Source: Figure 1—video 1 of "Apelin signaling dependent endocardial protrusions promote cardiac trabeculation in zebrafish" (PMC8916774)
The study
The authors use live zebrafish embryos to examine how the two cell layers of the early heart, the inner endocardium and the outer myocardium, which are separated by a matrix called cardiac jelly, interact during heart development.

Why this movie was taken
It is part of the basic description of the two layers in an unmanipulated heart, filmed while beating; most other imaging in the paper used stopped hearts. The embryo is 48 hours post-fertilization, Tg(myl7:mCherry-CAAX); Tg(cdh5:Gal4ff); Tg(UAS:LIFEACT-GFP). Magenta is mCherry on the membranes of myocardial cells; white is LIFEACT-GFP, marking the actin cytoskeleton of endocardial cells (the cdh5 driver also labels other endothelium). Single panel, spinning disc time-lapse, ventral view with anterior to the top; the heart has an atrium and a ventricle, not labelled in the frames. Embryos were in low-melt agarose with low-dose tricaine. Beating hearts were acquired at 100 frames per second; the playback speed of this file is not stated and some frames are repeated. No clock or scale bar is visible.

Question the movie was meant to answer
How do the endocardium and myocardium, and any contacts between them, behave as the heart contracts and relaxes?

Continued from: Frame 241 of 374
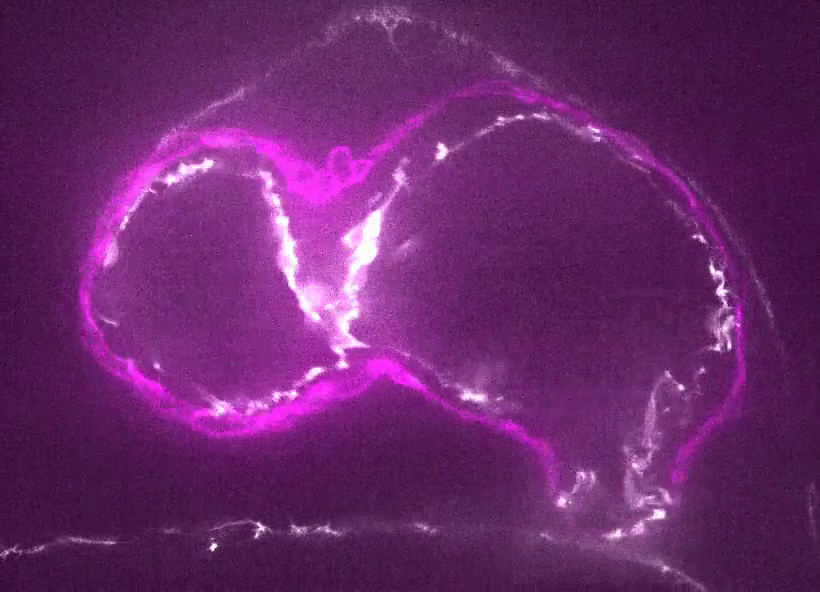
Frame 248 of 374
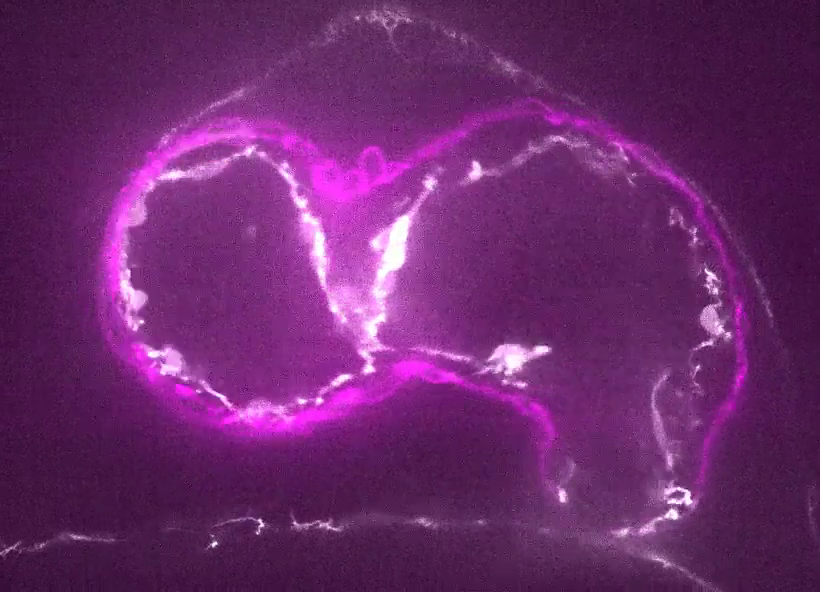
The atrium continues to contract and draws the canal and ventricle toward itself, approaching the frame 114 phase. Its roof descends while its far wall barely moves. The ventricle's outer curvature travels almost as far as the canal, so the chamber gains little length, but its outline still grows by roughly 8%: it is still filling.

The canal wedge moves almost rigidly, its tip still on the lower endocardium, suggesting a firm, jelly-backed cushion, though a full seal remains unproven and is unlikely while the ventricle enlarges. Lower atrial endocardium buckles into an actin-rich clump that first stands up, then leans into the lumen on a straight strand, as expected when muscle shortens beneath excess lining. The inflow gap stays wide.

Beneath the ventricle's upper wall the lining separates across jelly, while rounded, probably endocardial cells appear along the outer curvature, close to muscle. Because the chamber is enlarging rather than shrinking, this weakens my frame 162 crowding explanation; movement through the plane probably contributes. No discrete contact is clear there.

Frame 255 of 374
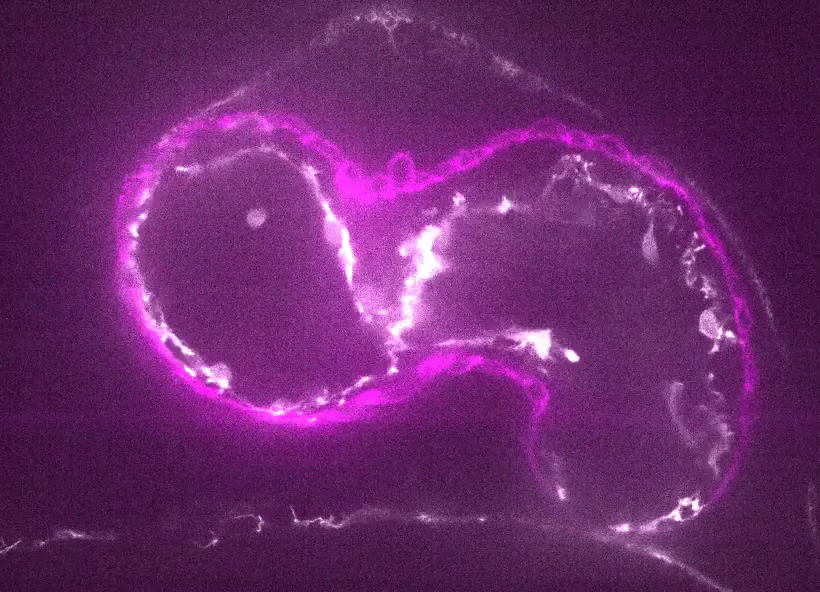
The ventricle reaches its fullest while the atrium's contraction concentrates toward the canal and its inflow half begins to relax. Ventricular myocardium rises along its upper wall, and its outline grows by roughly another tenth to its largest in the beat, though the wedge makes the canal border uncertain. The far lower atrial myocardium spreads outward as the roof near the canal draws in, and roof muscle cells stand out as rounded outlines, as expected if shortening cells thicken. The apparent pause beforehand is repeated frames, not a rest in the beat.

The atrial endocardium crumples under the shrinking roof into knotted loops, with one teardrop-shaped cell hanging into the lumen. The wedge's atrial arm also goes from straight to kinked while its tip stays on the lower endocardium. This qualifies my frame 248 "firm cushion": its jelly holds position but lets the lining buckle.

The ventricle's upper myocardium moves off the lining, widening the jelly gap, so no tight tether is apparent there. The rounded outer-curvature cells largely vanish, again suggesting through-plane motion. A round body, probably a blood cell, sharpens in the lumen but barely drifts, suggesting little in-plane flow around it.

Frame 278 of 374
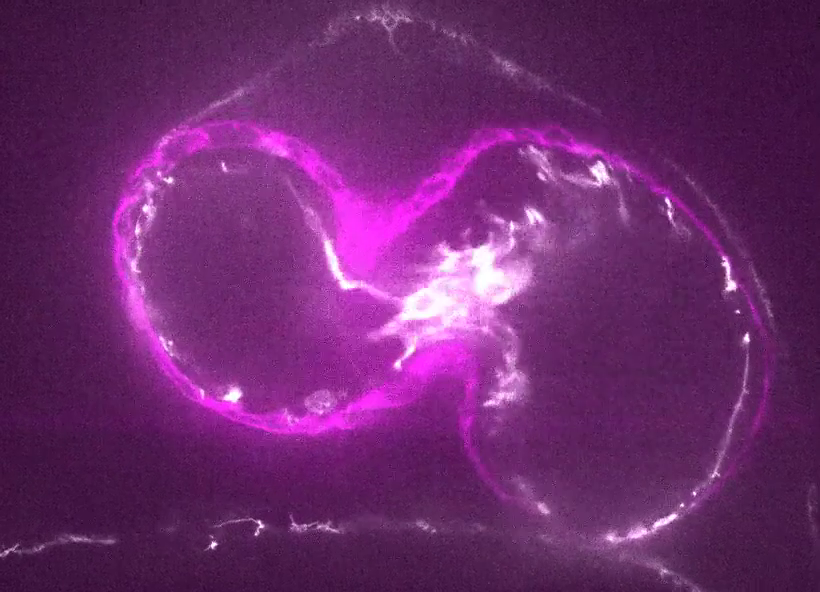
The heart repeats the frame 128 handover, with contraction reaching the canal as the atrium relaxes. The far atrial wall moves outward and its crumpled endocardium smooths into a thin strip; the inner wall then bulges after the canal as the canal shifts toward the ventricle. Ventricular myocardium thickens along its upper wall while its outer curvature barely moves, so contraction there is probably just beginning.

The upper canal myocardium plunges toward the lower wall, and the jelly-filled wedge collapses in order: its atrial arm fragments, a bright hook forms against the lower endocardium, then a dense multicellular mass fills the canal. This progressive packing supports a muscular squeeze as a cause, with movement through the plane contributing. The mass probably hinders backflow, though out-of-plane gaps remain possible. The ventricular arm's lower part vanishes, then returns as a thin strand joining the mass, supporting my frame 128 suggestion that it leaves the plane. The round body in the ventricular lumen also fades, probably out of plane.

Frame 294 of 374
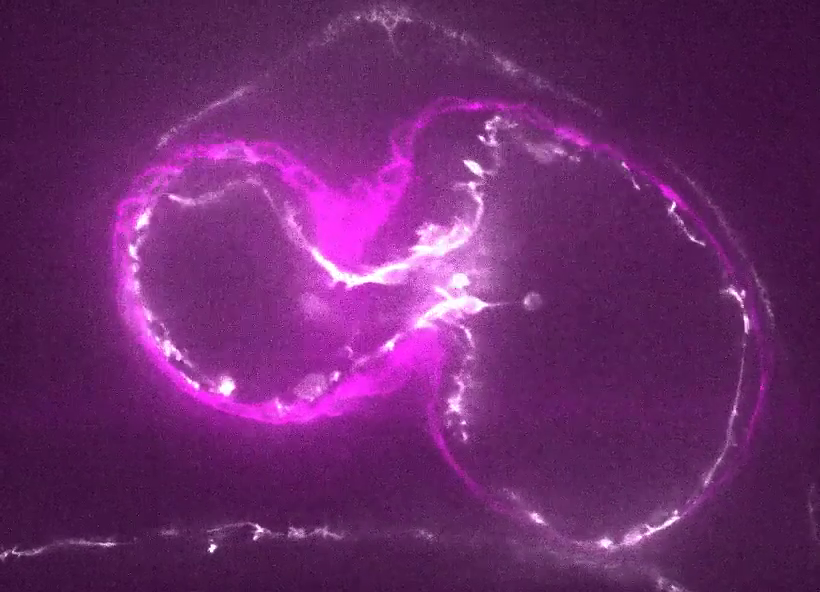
The ventricle is now contracting while the canal half of the atrium relaxes and fills, repeating frame 151. Ventricular myocardium moves down and thickens along its upper wall and draws the canal toward a nearly still outer curvature. The atrial roof and inner wall bulge after it, so the atrium stretches against its fixed far wall.

The packed canal endocardium first loosens, then resolves into upper and lower sheets, leaving a funnel open to the ventricle and narrow at the atrial end, through the same intermediate stage as the beat before. The canal myocardium does not clearly part, so ventricular pressure spreading the sheets against their jelly, or movement through the plane, explains this better than muscle reopening. No seal is visible.

The lower sheet's pointed projection returns with its thread and round body, which move together, reviving the tether idea weakened at frame 177. Late on, the lining beneath the ventricle's upper wall appears as a kinked strand separated by jelly, without a clear contact.

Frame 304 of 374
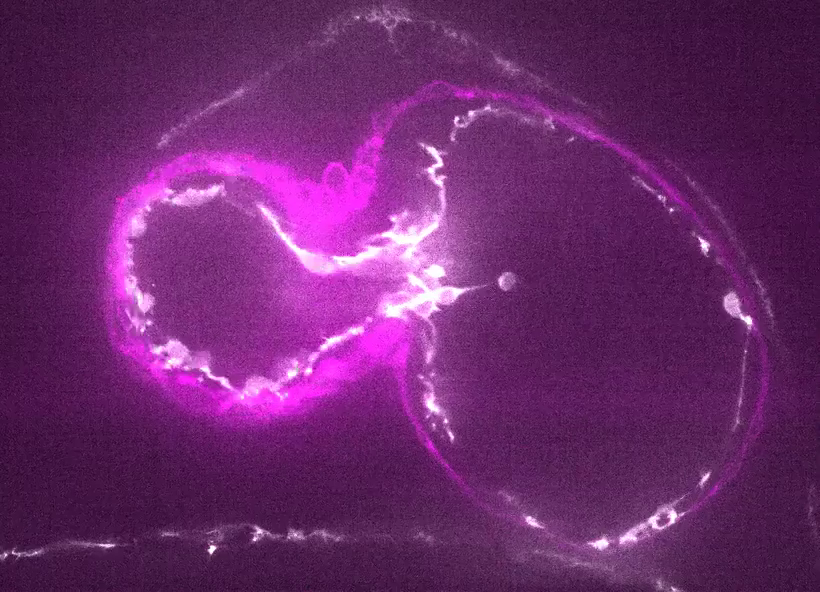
The ventricle continues to contract while the atrium fills, repeating the frame 162 phase. Ventricular myocardium thickens and closes on the lumen from above, and the canal is drawn toward an outer curvature that barely moves. The atrium's inner wall follows and its roof lifts while its far wall stays put, so ventricular shortening again appears to stretch it. Muscle cells over the canal again bulge as rounded outlines, fitting thickening as they shorten.

Endocardial cells round up along the outer and lower curvature as the lumen shrinks, partly restoring the crowding explanation I weakened at frame 248, though motion through the plane remains possible. Beneath the upper wall, muscle closes on the lining and the jelly thins. The lining's peak nears the muscle, then breaks in this section, leaving contact unproven.

The canal sheets crowd without visibly sealing. The round body and its thread travel with the projection, strengthening the tether idea. A rounded, probably endocardial cell appears on the far atrial wall.

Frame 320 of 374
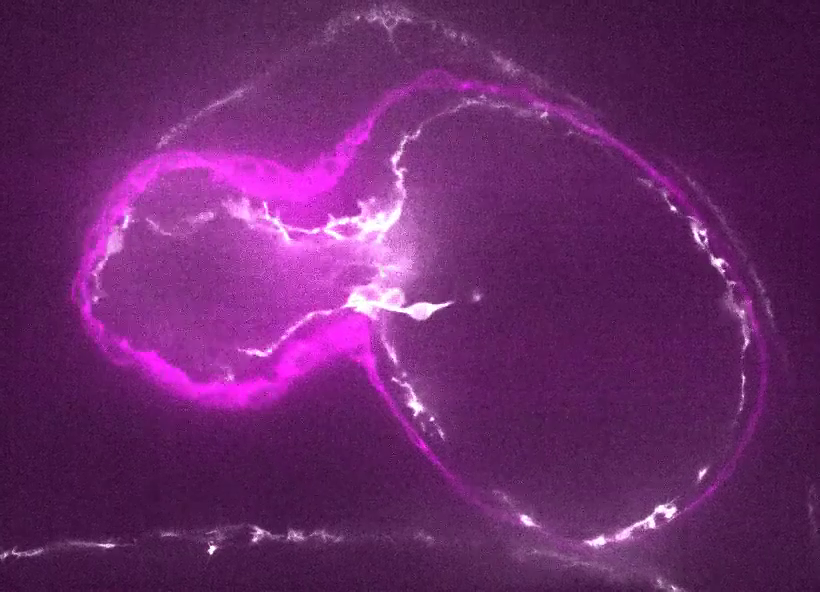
The ventricle nears the end of its contraction as the atrium finishes filling, repeating frame 177. Its outline still shrinks, by about 9%, mainly as the upper and lower walls close in. After a slow start, the outer-curvature myocardium moves outward and thins, and the bulging muscle cells over the canal flatten, so these regions may be yielding or moving through the plane before the chamber as a whole relaxes. The canal moves the same way, so the ventricle mostly shifts and the atrium stretches against its fixed far wall.

The endocardium separates from this changing muscle. Beneath the upper wall its taut sheet becomes a spiky mesh across wider jelly, with no clear attachment. The lower sheet peels away to a free-looking end, and the rounded outer-curvature cells fade; since the chamber is still shrinking, tissue leaving the plane is likelier than relief of crowding. Kinked lining near the atrial roof straightens and far-wall patches join into a strip, fitting passive stretch.

The canal sheets part slightly, perhaps as the narrow canal region widens. The round body dims while keeping pace with the spindle-shaped projection, so it probably leaves focus rather than detaching; this tempers the doubt I raised at frame 177.

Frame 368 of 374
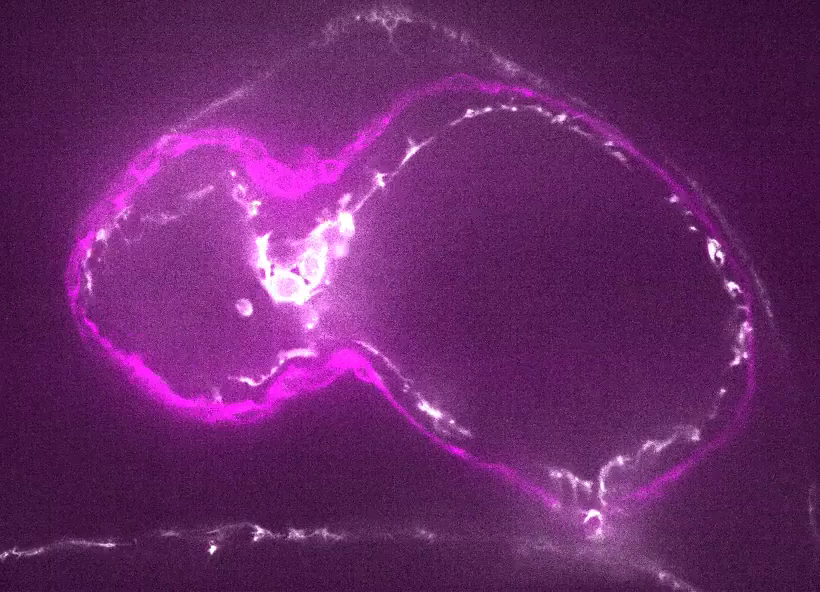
The ventricle completes its emptying, pauses near its smallest size, then starts to fill as the atrium begins to contract, a third run of the frame 222 sequence. Its outline is smallest around frames 325–340; by the end it has widened by about a fifth and lost its notch, but it is far from full. While it is small and the jelly gap wide, the outer-curvature endocardium again reaches the myocardium with branched, actin-rich protrusions, where the authors' arrows mark contacts (frames 327–356). The arrow beneath the upper wall near the canal also returns, as in the two earlier beats. Contacts recurring in the same places at this phase suggest lasting anchors, drawn out as the lining retracts or seen when they cross the plane, since rebuilding them each beat is less likely. As filling begins, the outer lining moves back close to muscle and the branches become hard to see.

The upper canal cushion enters the ventricle quickly, then holds position while its lining on the atrial side straightens. The spindle-shaped projection bends from its base before disappearing, again fitting deflection by inflow, and a round body, probably a blood cell, appears in the ventricle.

Atrial contraction then buckles the lowest endocardium into strands meeting at a break in the myocardium, strengthening the inflow-tract reading.

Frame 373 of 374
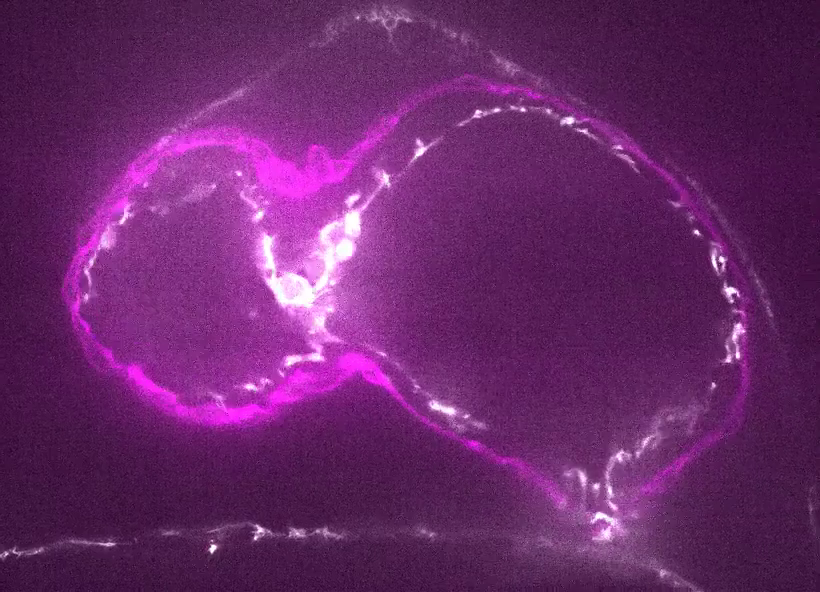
The atrium is early in contraction, and the canal cushions meet for the third time, repeating the phase seen at about frames 94 and 234. The upper cushion's dense cell cluster draws out into a wedge with two actin-rich arms around jelly, and a fainter bridge of endocardium now joins its tip to the upturned lower sheet. The cushions therefore touch in this plane before most atrial narrowing. In both earlier beats the ventricle went on to grow by over a third after this contact, so the canal as a whole is probably still open above or below. Shifting pressure probably brings the cushions together, but tissue crossing the plane could add to the bridge.

The far atrial myocardium moves slightly inward and its lining bunches. At the inflow, the endocardial strands begin to part in the same step, so their order relative to canal contact cannot be resolved here.

Ventricular myocardium still spreads, enlarging the outline by about 6%, and its lining lies closer to the lower and outer muscle, in patches. The outer-curvature lining stays near the muscle without a discrete contact visible. The round body nearly vanishes without drifting far, so it probably left the plane.

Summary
The heart is a muscular tube around a compliant endocardial lining, coupled through cardiac jelly. It repeats nearly the same cycle, about 138 frames long, through almost three beats. Times are frame numbers, because repeated frames prevent a reliable rate. The ventricle contracts at about frames 1–50, 121–190 and 259–330, shrinking by about 40% in outline. Its myocardium thickens and draws the canal toward the outer curvature, while the atrium stretches and fills in step. The ventricle then stays near its smallest size (about 48–82, 187–217, 325–357) while its wall thins and dents, endocardial protrusions span to the outer-curvature muscle, and the upper canal endocardium appears in the ventricle as a cushion. Most filling comes next, as the atrium contracts from its inflow end toward the canal (about 84–124, 220–264, and from 361) and its endocardium crumples. The ventricle is fullest at about 119 and 255–259. During filling the cushion becomes a jelly-filled wedge touching the lower endocardium (from about 94, 234, 372). Late canal contraction packs it into a dense mass (139, 278), which opens into two sheets as the ventricle contracts (144, 287). Close recurrence suggests passive folding and sliding, with tissue also crossing the plane, rather than actin rebuilding.

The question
Partly answered. The layers move together overall but not rigidly. Muscle shortening folds the endocardium and changes the jelly gap regionally. At the outer curvature the lining lies close to muscle when the chamber is full (119, 259) and about twice as far away when it is smallest (54–86, 192–222, 341–362). Jelly is also thickest at end-systole in other embryonic hearts [PMC6463132]. In that emptied state, branched endocardial protrusions touch, or come very near, ventricular myocardium where the authors' arrows mark them (50–83, 188–217, 327–356), including one site beneath the upper wall. As filling begins, the lining returns to the muscle and the branches are lost to view. Their recurrence in the same places suggests lasting anchors drawn out each beat. A single optical plane cannot show whether they persist, detach or leave focus. Attachment and force transmission are not shown, and nothing here tests their function.

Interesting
1. The canal cushions touch when the ventricle is only about a third filled, yet its outline then grows by another third or more (frames 94–119, 234–259). Blood probably passes outside this plane, so contact is fairly certain but closure is not. The inflow also opens during atrial contraction, so some blood may leak backward there. Reversing flow at the canal is normal in the second and third days [PMC2773122]. Fast volumetric imaging with labelled red cells would test both routes.

2. A spindle-shaped endocardial projection from the canal points into the atrium during ventricular contraction (frame 177), sometimes with a round body on a thread. It could be a flow-deflected valve cell, a delaminating cell, or a cell with a caught blood cell. It recurs reliably, but its identity is a guess. Single-cell labelling, a blood marker and later tracking would help.

3. Ventricular shortening seems to stretch the atrium, whose far wall stays put and which is largest just when the ventricle is smallest (frames 278–330). This may assist atrial filling. The motion is clear; the cause is moderately uncertain, since venous inflow could contribute. Silencing ventricular contraction optogenetically while measuring atrial filling would separate them.

